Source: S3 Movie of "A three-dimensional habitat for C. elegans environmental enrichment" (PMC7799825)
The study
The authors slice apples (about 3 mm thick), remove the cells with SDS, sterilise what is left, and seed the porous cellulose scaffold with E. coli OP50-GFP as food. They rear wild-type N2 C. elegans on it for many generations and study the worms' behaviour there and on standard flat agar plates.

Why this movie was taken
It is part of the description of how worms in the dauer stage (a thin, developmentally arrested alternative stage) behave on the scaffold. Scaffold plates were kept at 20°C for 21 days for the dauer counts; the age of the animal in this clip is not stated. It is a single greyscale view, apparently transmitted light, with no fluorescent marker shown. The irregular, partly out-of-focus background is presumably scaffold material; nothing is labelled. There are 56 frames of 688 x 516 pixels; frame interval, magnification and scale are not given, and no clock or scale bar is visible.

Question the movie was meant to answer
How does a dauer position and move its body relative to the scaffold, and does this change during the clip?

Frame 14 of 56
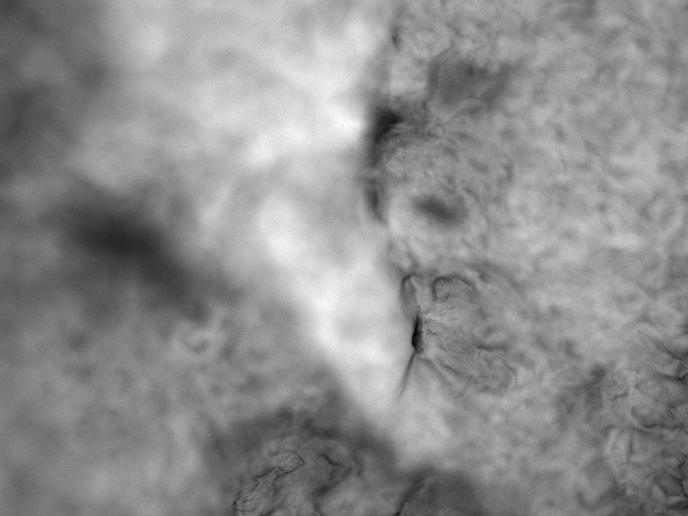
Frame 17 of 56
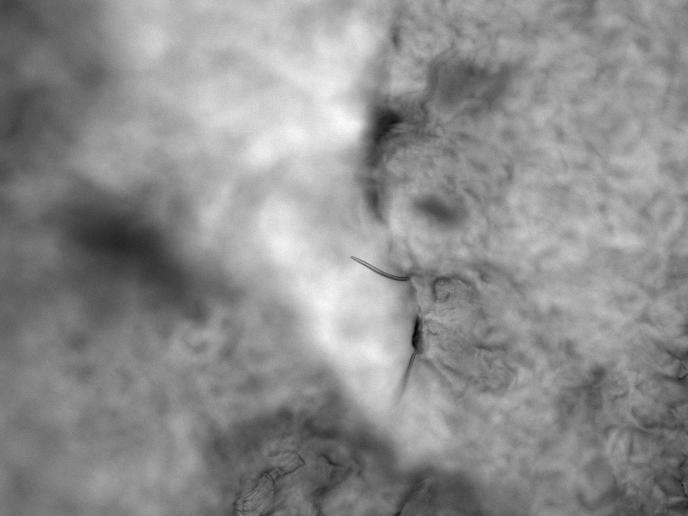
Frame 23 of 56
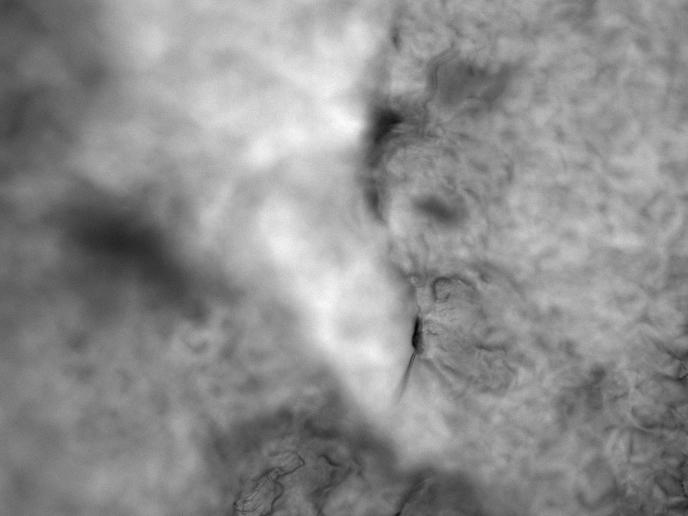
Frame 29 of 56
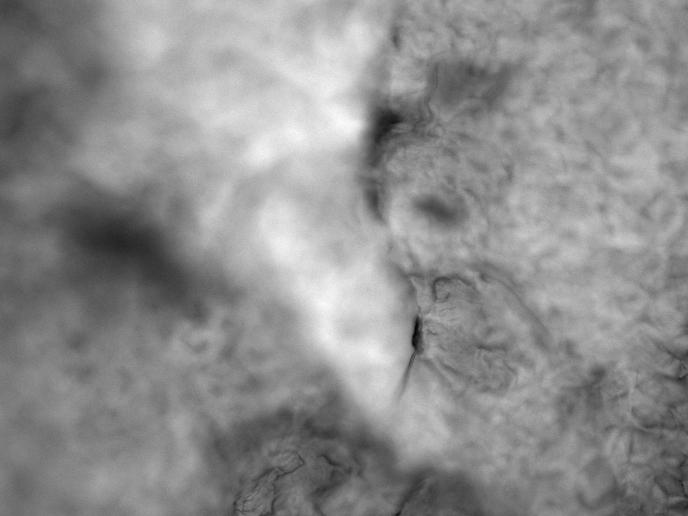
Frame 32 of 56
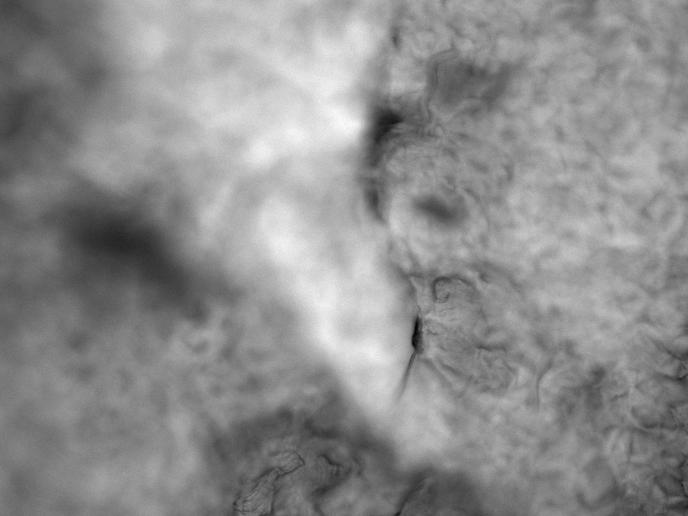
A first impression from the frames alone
The last sweep carries the worm onto the scaffold, and waving turns directly into crawling away. Seen: from the same hold, the free part points up along the rim (18), curls over the cellulose (19), shortens to a stub (21), and arches as a faint shaft on the scaffold side (23). The hold is then empty, and a slender body travels away over the scaffold (29-34). Known: nictating dauers anchor the tail and can switch between nictation and travel. Inference: landing contact of the head may itself end waving, or the animal may already have switched state and used the sweep to dismount. No carrier or neighbour touches it in view. The exit runs through the sweep: the worm does not retract and back down.

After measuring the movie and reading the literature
Waving dauer bends over and crawls off
A young worm that had been waving from the edge of an apple scaffold bends over onto the scaffold, appears to free its tail last and crawls away, but this one event does not show that touching the surface is what ended the waving.

The test that would decide the cause, many endings filmed at full rate in several planes with contact scored, cannot be run on this clip, and the small count available speaks against a simple touch rule. What can be checked is the sequence, and it holds for the one ending filmed (1 of 1).

Dauers that nictate hold on by the tail and wave the rest of the body. For 21 frames this worm is anchored at one point on the rim, waving mostly over the open side. In frame 18 it points up along the rim and in frame 19 it curls over the cellulose. In frames 20-21 only the base is sharp and the far end blurs. A loop then appears at the hold, an arch forms on the scaffold side, and a leading end comes out of the arch in frame 24. By frame 26 the animal is on the scaffold, and it has left the view by frame 40. One moving body is found in 23 of 23 frames, its outline overlaps the previous one in 22 of 22 steps, and the hold stays empty from frame 28 to frame 48. The weakest link is frames 19-20, where overlap is 0.22. No cut or refocus lies near. A withdrawal followed by a different worm is therefore very unlikely. That the leading end is the head and the loop is the tail coming free is inference.

The first reader offered two causes. The clip cannot confirm either. Landing is blurred and the frame interval is unknown. Contact as a trigger is the weaker one: in frame 2 the body is in focus and appears to reach the rim, in frame 14 it lies along the rim, and waving continues both times. So one of three apparent approaches was followed by an exit. A prior switch to crawling, with the sweep as the way down, fits at least as well, and a passive fall is not excluded. A blurred moving body overlaps the free tip in frame 16, so a neighbour's touch is not ruled out either. None of the other movies shows a second such ending (0 of 3).

The paper titles this file 'Waving C. elegans dauer ending nictation', and its text and figures say nothing on route or cause. Dauers are known to alternate nictation with crawling, and stopping rates are routinely scored. What is left as new is a small description: this one animal left forward, over the rim. I score it low.

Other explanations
(1) Head contact itself ends waving: about 0.15, lowered by the count. Of three approaches to the scaffold after leaving the open side, two (frames 2 and 14) were followed by more waving and one (frames 18-23) by the exit. In frame 2 the body is in focus and its end reaches the dark spot on the in-focus rim, so contact is likely but depth is not measured. For: frames 18-19 are the first clear sweep to the scaffold side. (2) The worm switched to crawling first and used the sweep to step down: about 0.6; alternation with crawling is ordinary. (3) Passive fall or capillary collapse, then crawling: about 0.2. (4) Withdrawal and a different worm crawling out: about 0.04, given a check. (5) Focus, splice or display artefact: about 0.01. Choosing between 1, 2 and 3 needs full-rate, multi-plane film of many endings with contact scored, and mutants or ablations; none can be run here.

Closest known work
Nearest: PMC7799825 (opened), which titles the same clip as ending nictation; left over is only the route (forward over the rim). PMC9881375 (opened passages): infective juveniles and dauers alternate nictation bouts with crawling; bout number and duration scored; no landing posture in the passages read. PMC10393159 (opened passages): stopping rates of about 0.05-0.09 per second from human scorers in its test video; contact not tested as a trigger in the passages read. PMC10899629 (opened passages): IL2 and RIG neurons in nictation. PMC4133384 (opened passages): defines nictation in parasitic larvae. PMC5561207: opened, no matching passage. No paper testing contact as the end of a bout turned up in 8 searches, which match titles and abstracts only.

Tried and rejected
Two-worm swap: continuity test run and it came out against the swap. Focus or splice artefact: rejected. Frame 21 as a retracting stub: not favoured, since the far end is blurred and not absent. A second ending in S2: three nictators followed, none found. The tip tracker gave false tips in frames 2, 4 and 16 and these are not used. S4 is not used for contact ending nictation: the pick overlaps the group in several frames before a worm goes onto it in frames 11-14, contact depth is unknown, the pick moves, and the paper calls it jumping.

